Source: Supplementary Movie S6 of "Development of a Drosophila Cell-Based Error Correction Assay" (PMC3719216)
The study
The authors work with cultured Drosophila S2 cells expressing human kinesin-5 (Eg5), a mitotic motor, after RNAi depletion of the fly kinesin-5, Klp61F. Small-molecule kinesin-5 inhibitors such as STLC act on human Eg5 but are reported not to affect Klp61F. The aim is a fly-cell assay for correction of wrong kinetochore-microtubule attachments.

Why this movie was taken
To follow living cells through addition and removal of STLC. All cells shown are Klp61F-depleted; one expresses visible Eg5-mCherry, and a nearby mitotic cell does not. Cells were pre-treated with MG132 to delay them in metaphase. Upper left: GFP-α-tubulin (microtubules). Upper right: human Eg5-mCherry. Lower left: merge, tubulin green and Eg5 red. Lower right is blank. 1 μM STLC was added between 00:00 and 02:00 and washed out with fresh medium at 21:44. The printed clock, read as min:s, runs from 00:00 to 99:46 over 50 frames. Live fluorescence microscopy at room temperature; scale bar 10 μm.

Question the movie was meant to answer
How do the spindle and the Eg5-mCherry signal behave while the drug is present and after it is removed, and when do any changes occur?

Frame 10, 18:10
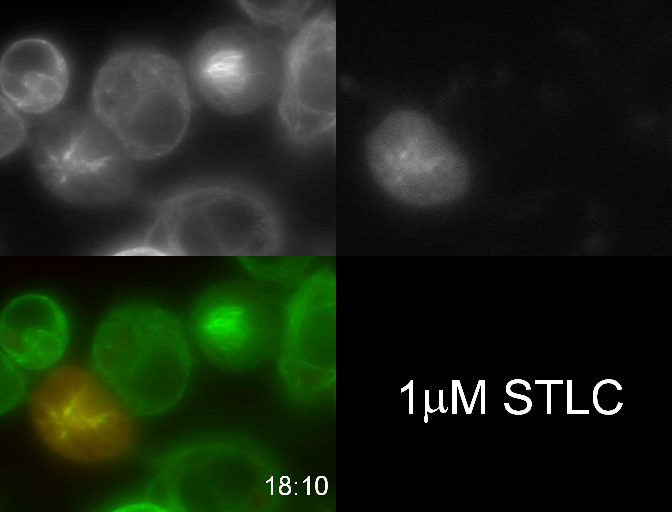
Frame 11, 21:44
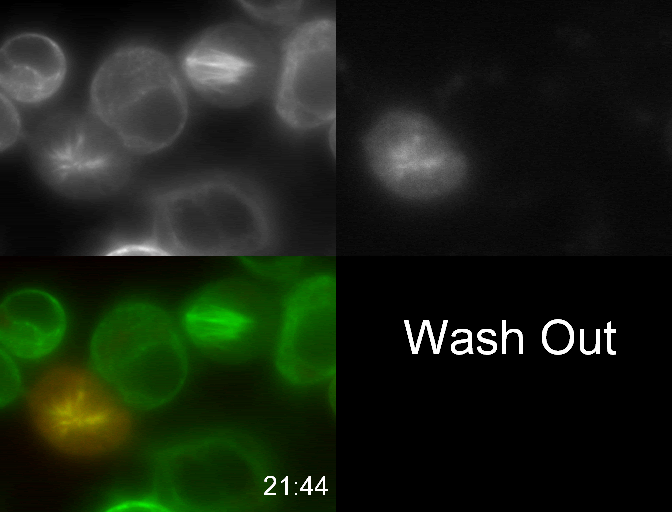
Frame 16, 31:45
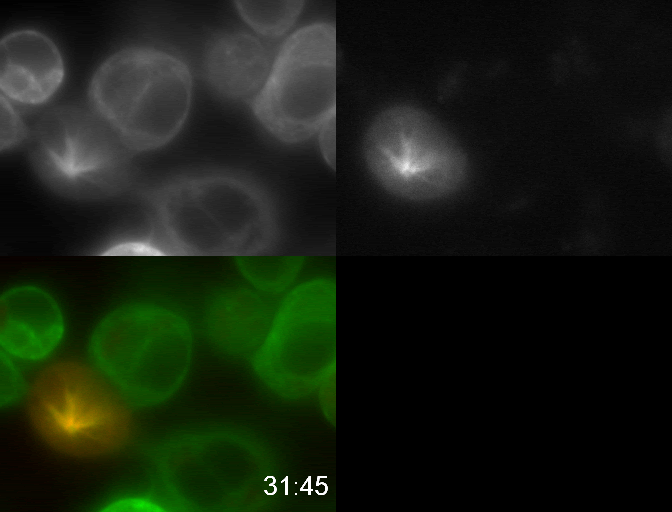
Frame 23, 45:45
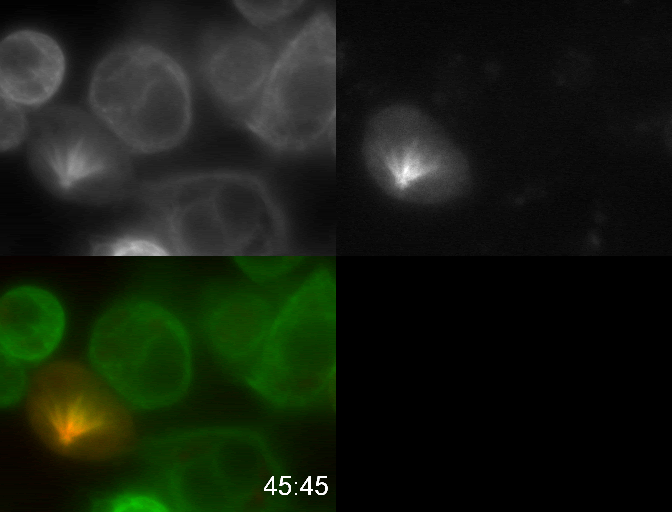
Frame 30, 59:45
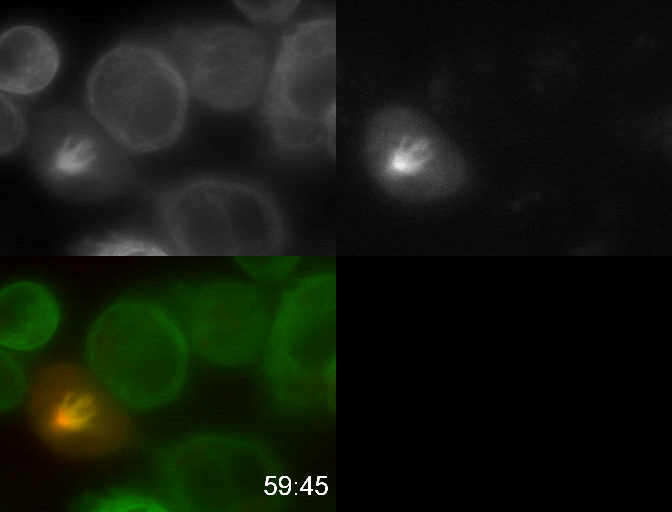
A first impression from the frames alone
Both mitotic cells go from radial array to parallel bundles to elongation to pinching, with or without visible Eg5, so barrel formation may be partly a cell-cycle step and not only Eg5 recovery. Seen: the Eg5-negative cell has near-parallel bundles by 14:10-18:10, elongates by 21:44-23:45 and narrows at a waist by 25:44. The Eg5 cell forms a barrel at 69:45-73:46, elongates from 79:45 and then pinches. In both, parallel bundles precede elongation by roughly 4-10 min. Inference: the roughly 50 min wait for bipolarity may end when the cell nears anaphase, for example through changing Cdk1 activity or new antiparallel bundling, instead of when Eg5 reaches a threshold. The drug washout probably removed MG132 too, so motor recovery and permission to exit mitosis are confounded in this movie. Only two cells are compared, and the neighbour could simply have rotated into side view.

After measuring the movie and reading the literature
Neighbour divides without visible Eg5; cause unclear
One fly cell with no detectable human Eg5 went from a star-like array to parallel bundles, elongation and pinching, much as its one Eg5-expressing neighbour did almost an hour later, but the movie cannot tell whether leaving mitosis built a two-ended spindle or whether the first cell's second end was simply out of view.

The measurements that could settle this are missing. There is no cyclin reporter, chromosome or pole marker, or z-stack, and my attempt to score two-endedness failed its calibration because known monopoles and bipoles overlapped. The question of cause stays open.

The observation largely stands. Both mitotic cells in the movie (2 of 2) go from a disordered array to parallel bundles, elongate and pinch. The neighbour, with no Eg5-mCherry on its spindle above cytoplasm, rises in bundle order from 0.03-0.05 at 10-12 min to 0.79 at 21:44, and lengthens from 40 to 86 px between 18:10 and 23:45. The Eg5 cell repeats the last six minutes closely about 56 min later.

That shared ending is ordinary. In the one measurable control cell, Movie S2, order also rises from 0.52-0.69 to 0.85 as elongation starts. Parallel bundles just before elongation mark anaphase and do not show how a monopole becomes a bipole.

The Eg5 cell adds timing. Eg5 rebinding plateaus by about 42 min, partial alignment begins at 51:45, and elongation follows at about 77 min. This order fits Eg5-led recovery. Three results limit it. A stable S5 monopole has similar order, 0.30-0.61. The Eg5 cell still looks like a one-ended cone to about 57:45. A clear barrel appears only 4-8 min before elongation, some 30 min after the Eg5 plateau, as the first reader said. A late push from the cell cycle is therefore possible.

The neighbour is weak evidence for such a push. The authors call it monopolar at the start, and it stays compact until 18:10. Yet about 13% of uninduced depleted cells were not monopolar, and its axis tilts out of focus as it divides. A tilted or incompletely depleted bipolar spindle is slightly favoured, as inference. The Eg5-negative cell in S5 stayed one-sided for an hour, but it was not seen to leave mitosis.

The MG132 confound is real. The paper describes pre-treatment, then new STLC medium at 0-2 min with MG132 not mentioned, so the block may have been lifted earlier than the reader assumed.

The paper reports the Eg5 cell's recovery and shows the elongated neighbour in Fig 5A without comment. The nearest known work shows that human cells need Eg5 before anaphase but not for elongation. What remains new is one fly cell, unproven.

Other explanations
1. Anaphase permission helps convert monopole to bipole (the reader's idea), about 0.3. For: neighbour goes from S 0.05 to elongation in under 10 min without visible Eg5; Eg5-cell barrel comes only 4-8 min before elongation and long after the Eg5 plateau; human anaphase elongation does not need Eg5. Against: far-end closure seems to begin about 16-18 min before elongation, by eye only; accumulation of bipoles in Fig 5B, though MG132 status there is not stated.
2. Reverse causality: bipolarity satisfies the checkpoint and permits anaphase. Compatible with the best explanation for the Eg5 cell; no marker tests it.
3. Undetectable Eg5-mCherry works in the neighbour, about 0.1. Against: STLC was present during alignment and spindle signal is not above cytoplasm.
4. MG132 timing. The paper describes pre-treatment for 30-60 min, then exchange into 'new media containing 1 uM STLC' at 0-2 min, MG132 not mentioned. Inferred: the block may have been removed then, not at 21:44. The neighbour elongates between 18:10 and 21:44, so any block was not holding. The confound the reader raised is real, but its start is probably earlier.
5. Rotation or focus artefact in the Eg5 cell, about 0.1: tubulin and Eg5 channels agree on collapse and barrel, but a tilt between 49 and 69 min is not excluded.

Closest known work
Nearest: PMC8098747 (opened, passages). In human RPE-1 cells Eg5 inhibition collapses metaphase spindles but does not stop anaphase elongation, since PRC1-KIF4A is a second sliding module. Same: kinesin-5 needed before anaphase, dispensable for elongation. Left as new: a fly cell that looked monopolar becoming two-ended at anaphase, 1 cell, unproven.
PMC4900577 (opened, passages): Cdk1 inhibition in G2 helps human spindles stay bipolar without Eg5 via Kif15; earlier stage, maintenance only.
PMC3080273 (opened, two passages): anaphase B in S2 cells; the passages returned give no Klp61F-depletion or monopole result.
PMC5509784 (not opened, search abstract): Eg5-independent bipolar assembly in human cells.
PMC3719216 (opened): the source; neighbour's division not discussed.

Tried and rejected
Two-endedness and aspect-ratio test: failed calibration, so not used to date bipolarity. Using S of 0.4-0.6 as a sign of bipolarity: rejected, because an S5 monopole gives 0.30-0.61. Consequently the 26-min lead is kept only as alignment, not as bipolarity. Neighbour spindle mCherry: none above cytoplasm during alignment; slightly higher at 23:45-25:44 (13.8 vs 13.5, 15.3 vs 14.0), when a moving red speck lies nearby. S5 as a control for division: not a fair test. Summed tubulin for rotation: suggestive only. Neighbour length from 25:44: dropped, only one half segmented. Ten searches returned no report of depleted S2 monopoles turning bipolar at anaphase; the index is partial.

